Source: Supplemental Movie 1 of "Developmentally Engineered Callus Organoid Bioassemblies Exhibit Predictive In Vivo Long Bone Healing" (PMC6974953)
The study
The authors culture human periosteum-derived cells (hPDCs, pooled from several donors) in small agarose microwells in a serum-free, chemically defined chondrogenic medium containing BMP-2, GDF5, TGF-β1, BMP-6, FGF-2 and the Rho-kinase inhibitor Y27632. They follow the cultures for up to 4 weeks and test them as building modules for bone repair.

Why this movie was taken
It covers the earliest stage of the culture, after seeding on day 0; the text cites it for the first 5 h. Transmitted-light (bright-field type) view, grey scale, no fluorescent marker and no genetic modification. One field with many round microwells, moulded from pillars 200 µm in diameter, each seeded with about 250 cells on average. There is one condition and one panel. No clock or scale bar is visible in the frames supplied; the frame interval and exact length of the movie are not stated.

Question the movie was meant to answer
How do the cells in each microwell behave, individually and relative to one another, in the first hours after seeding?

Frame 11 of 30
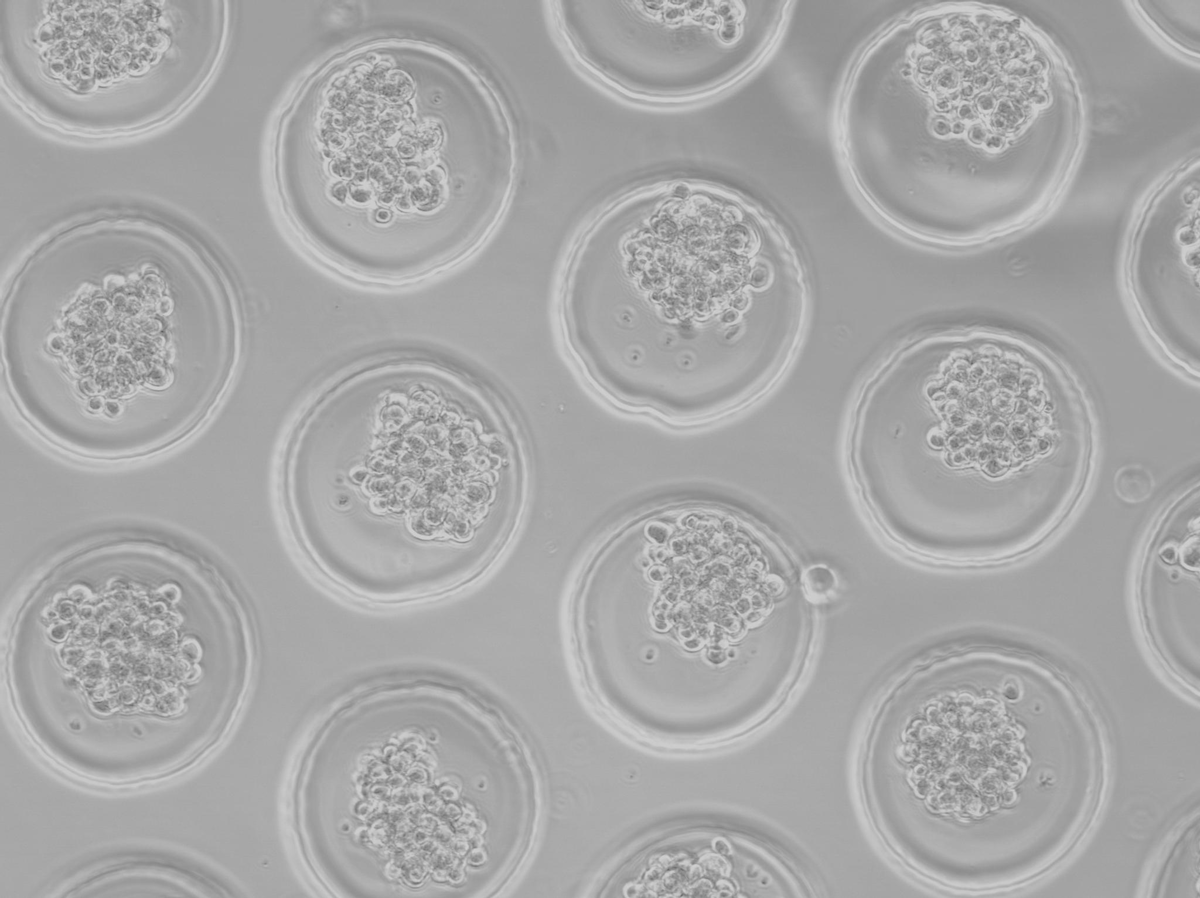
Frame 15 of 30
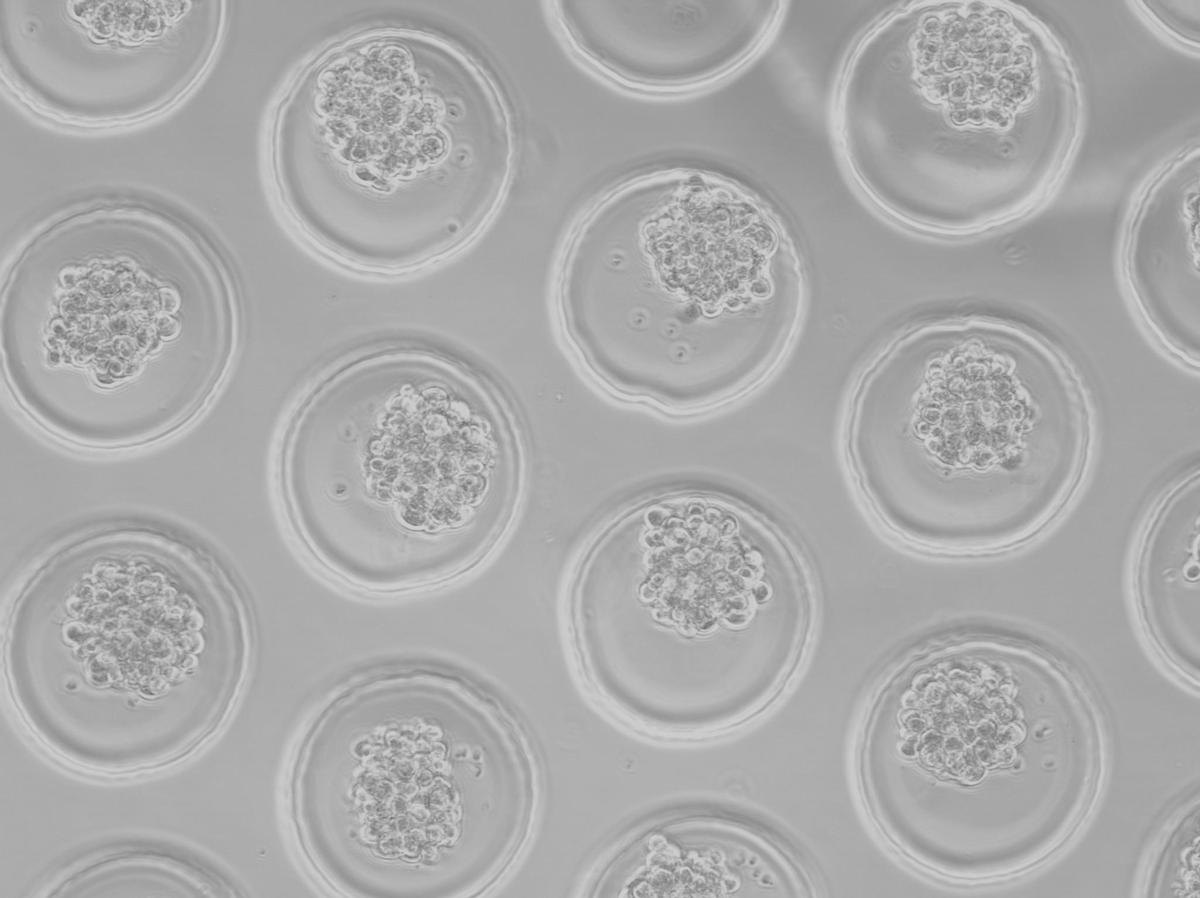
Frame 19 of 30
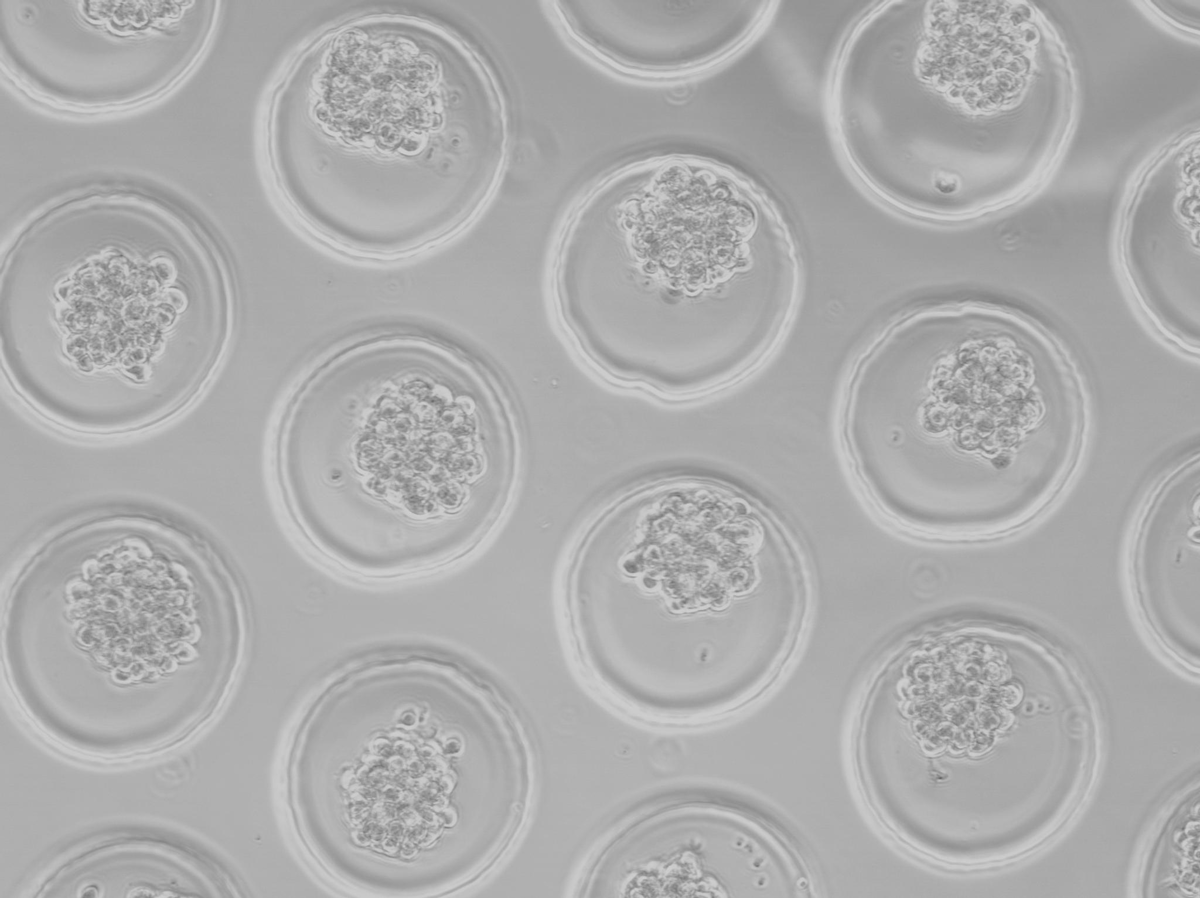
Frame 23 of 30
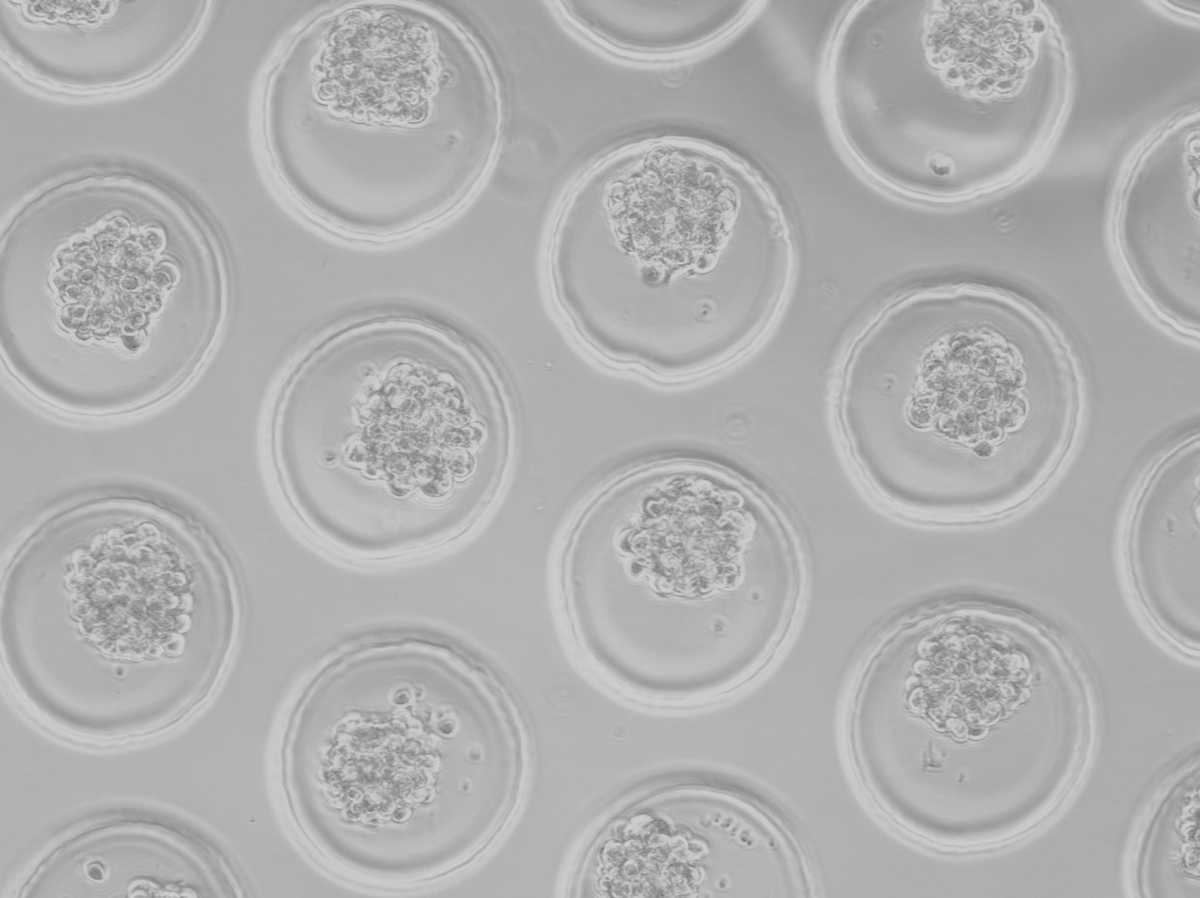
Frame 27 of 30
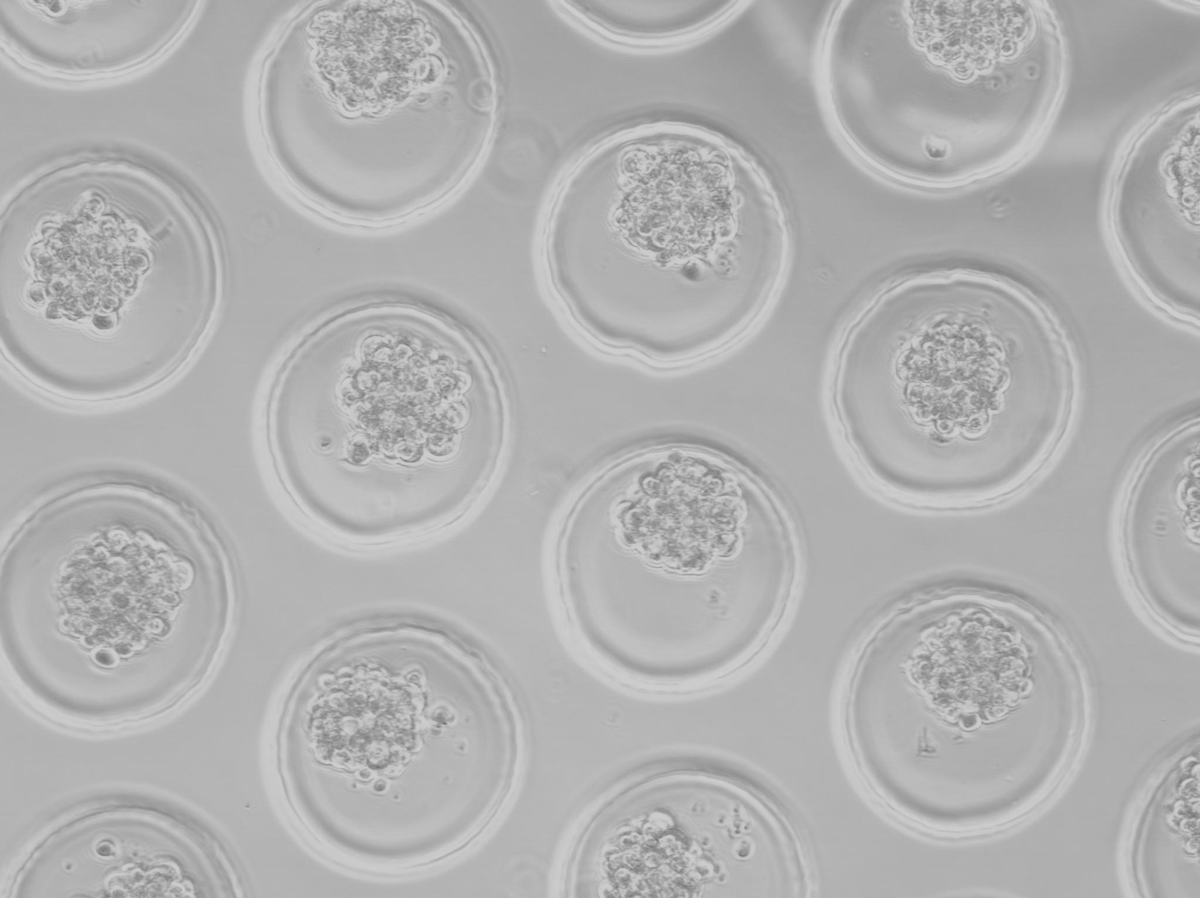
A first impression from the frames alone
A particle with no visible contact orbits the group in the same direction as the group turns. Seen: a speck separated from the group by clear medium can be followed from below the group, round its left flank (frames 18-22), to its upper left (frames 24-26). By eye this is roughly 90° clockwise over about a dozen frames. The group and the dark body on its margin turn clockwise over the same period, at a similar or somewhat lower rate. Its identity before frame 18 and after frame 26 is less certain. The notes followed only the attached body. Established: in slow viscous flow, a turning sphere drags fluid whose angular speed falls steeply with distance, roughly as the cube of radius over distance, and a nearby floor slows it more. A free particle that keeps pace is therefore hard to explain by the group stirring the medium. Inference: either medium circulates in the well and turns both, or an unseen strand (matrix or cell process) tethers the speck. This bears directly on whether the rotation is active.

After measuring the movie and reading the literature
Floating speck rounds a cell cluster, out of step
In one microwell a free speck travels about a quarter-turn round a cell cluster in the direction the cluster turns and by a similar total, but out of step with it, and a second speck beside the same cluster stays put while it turns, so the best guess is drifting debris; what pushed it is untested.

The tests that would settle the cause, inert beads in wells with and without cells and fast three-dimensional imaging, cannot be run here. Simulations also went partly against my preferred reading. What follows concerns one speck in one well.

In the middle-right microwell a small two-lobed speck, with clear medium around it in most frames, passes from below the cell group along its left flank to its upper left. After removing stage drift (stuck-speck control) it covers 89° clockwise in frames 13-26 (range 80-98°). The group turns 75° in the same sense (±22°). Totals therefore agree within error, as the first reader judged by eye.

The timing does not agree. In frames 13-16 the group turned 38° and the speck 9°. In frames 16-22 the group nearly stopped (5°) while the speck moved 44°; within frames 18-22, after the only likely identity swap, the speck moved 27° and the group 2°. Only in frames 22-26 do they match (36° and 32°). Step correlation is near zero, though few steps are available. Stirring by the group predicts about 2° in frames 16-22, so the first reader was right that stirring is insufficient. Rigid tethering does not fit the mismatch, and no strand is seen. A second free speck, missed before, kept its angle in frames 11-17 while the group turned, which argues against the whole well circulating; later flow or flow at another depth remains possible.

My best account, at about 55%, is diffusing and slowly drifting debris deflected round the group. This speck and one in another well both move up the image, and eight of eight groups measured sit above their well centres. Against it, pure diffusion reaches the observed angle in 0.05% of runs or fewer, the measured average drift in only 0.1%, and drift is not uniform between specks or wells. The directed part thus lacks a tested cause, and the track was chosen after the fact.

In the other well with a clear speck, co-rotation was not seen, with noisy group rotation. The paper cites the movie only for aggregation; the text passages, Figure 1 and Figure S1 that I opened show no motion. Nearest opened papers report aggregation monitoring (PMC6023212) and satellites drifting to a spheroid (PMC10419262). The speck gives no usable evidence on whether the group's rotation is active. I class it as incidental debris motion, of low interest.

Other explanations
(a) Circulation of medium turning both speck and group: about 18%. For: same sense, directed motion, matching rates in f22-26. Against: the second speck stays put in f11-17, and rates differ in f13-22. Flow starting later, or at another height, is not excluded; depth was not measured.

(b) Tether: about 7%. Rigid coupling to the group is against 44° versus 5° (f16-22), translation correlations of -0.09 and -0.20, and no visible strand. A thin strand to one moving surface cell is not excluded.

(c) Stirring by the turning group alone: about 3%. The upper-limit cube law (no floor) gives 36-44° in total and 2° in f16-22, against 98° and 44°; random walk plus stirring reaches 98° in 0.9% of runs.

(d) Several particles joined: about 12%. A swap at f17-18 is possible and the ends are uncertain; the mismatch survives in f18-22 alone.

(e) Stage-drift artefact: about 2%; excluded by rims and the stuck speck.

(f) Self-moving cell fragment: about 3%, untested.

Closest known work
Nearest by setting: PMC6023212 (passages opened), same cells, agarose microwells, automated bright-field monitoring of aggregation; passages read do not describe aggregate rotation or debris motion.
Nearest by behaviour: PMC10419262 (passages opened), satellite cell clusters drift to a parent spheroid in agarose wells, driving force left open. Same: free bodies drifting near a spheroid. Differs: 2 mm wells, tumour cells, clusters that fuse, no orbit.
PMC9943890 (passages opened): rotating attached T84 colonies, and cites rotating acini in gel. Same: coherent turning. Differs: attached epithelium, no free particle in the passages read.
PMC10672922 (listing only): particles in a rotating fluid, a physical system.
Left as new: only one debris track in one well, with no established cause. No search returned debris circling a turning aggregate, but searches covered titles and abstracts only.

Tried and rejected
Global phase correlation was replaced by rim-only registration. Automatic speck tracking linked mostly static rim texture and was kept only as a weak drift estimate. Group rotation in other wells often had NCC below 0.4 and is not claimed. Uniform upward drift, stirring and driftless diffusion were each simulated or tested and fail alone. Specks at the right of this well at f28-30, first read as one body moving against the group, are dropped as evidence: the f28 object looks different (bright ring, smaller dark core), and only f29-30 (10 px up) may be one body. Seeded tracks in C1 (3 frames) and BL (unstable) were too short or poor to use.

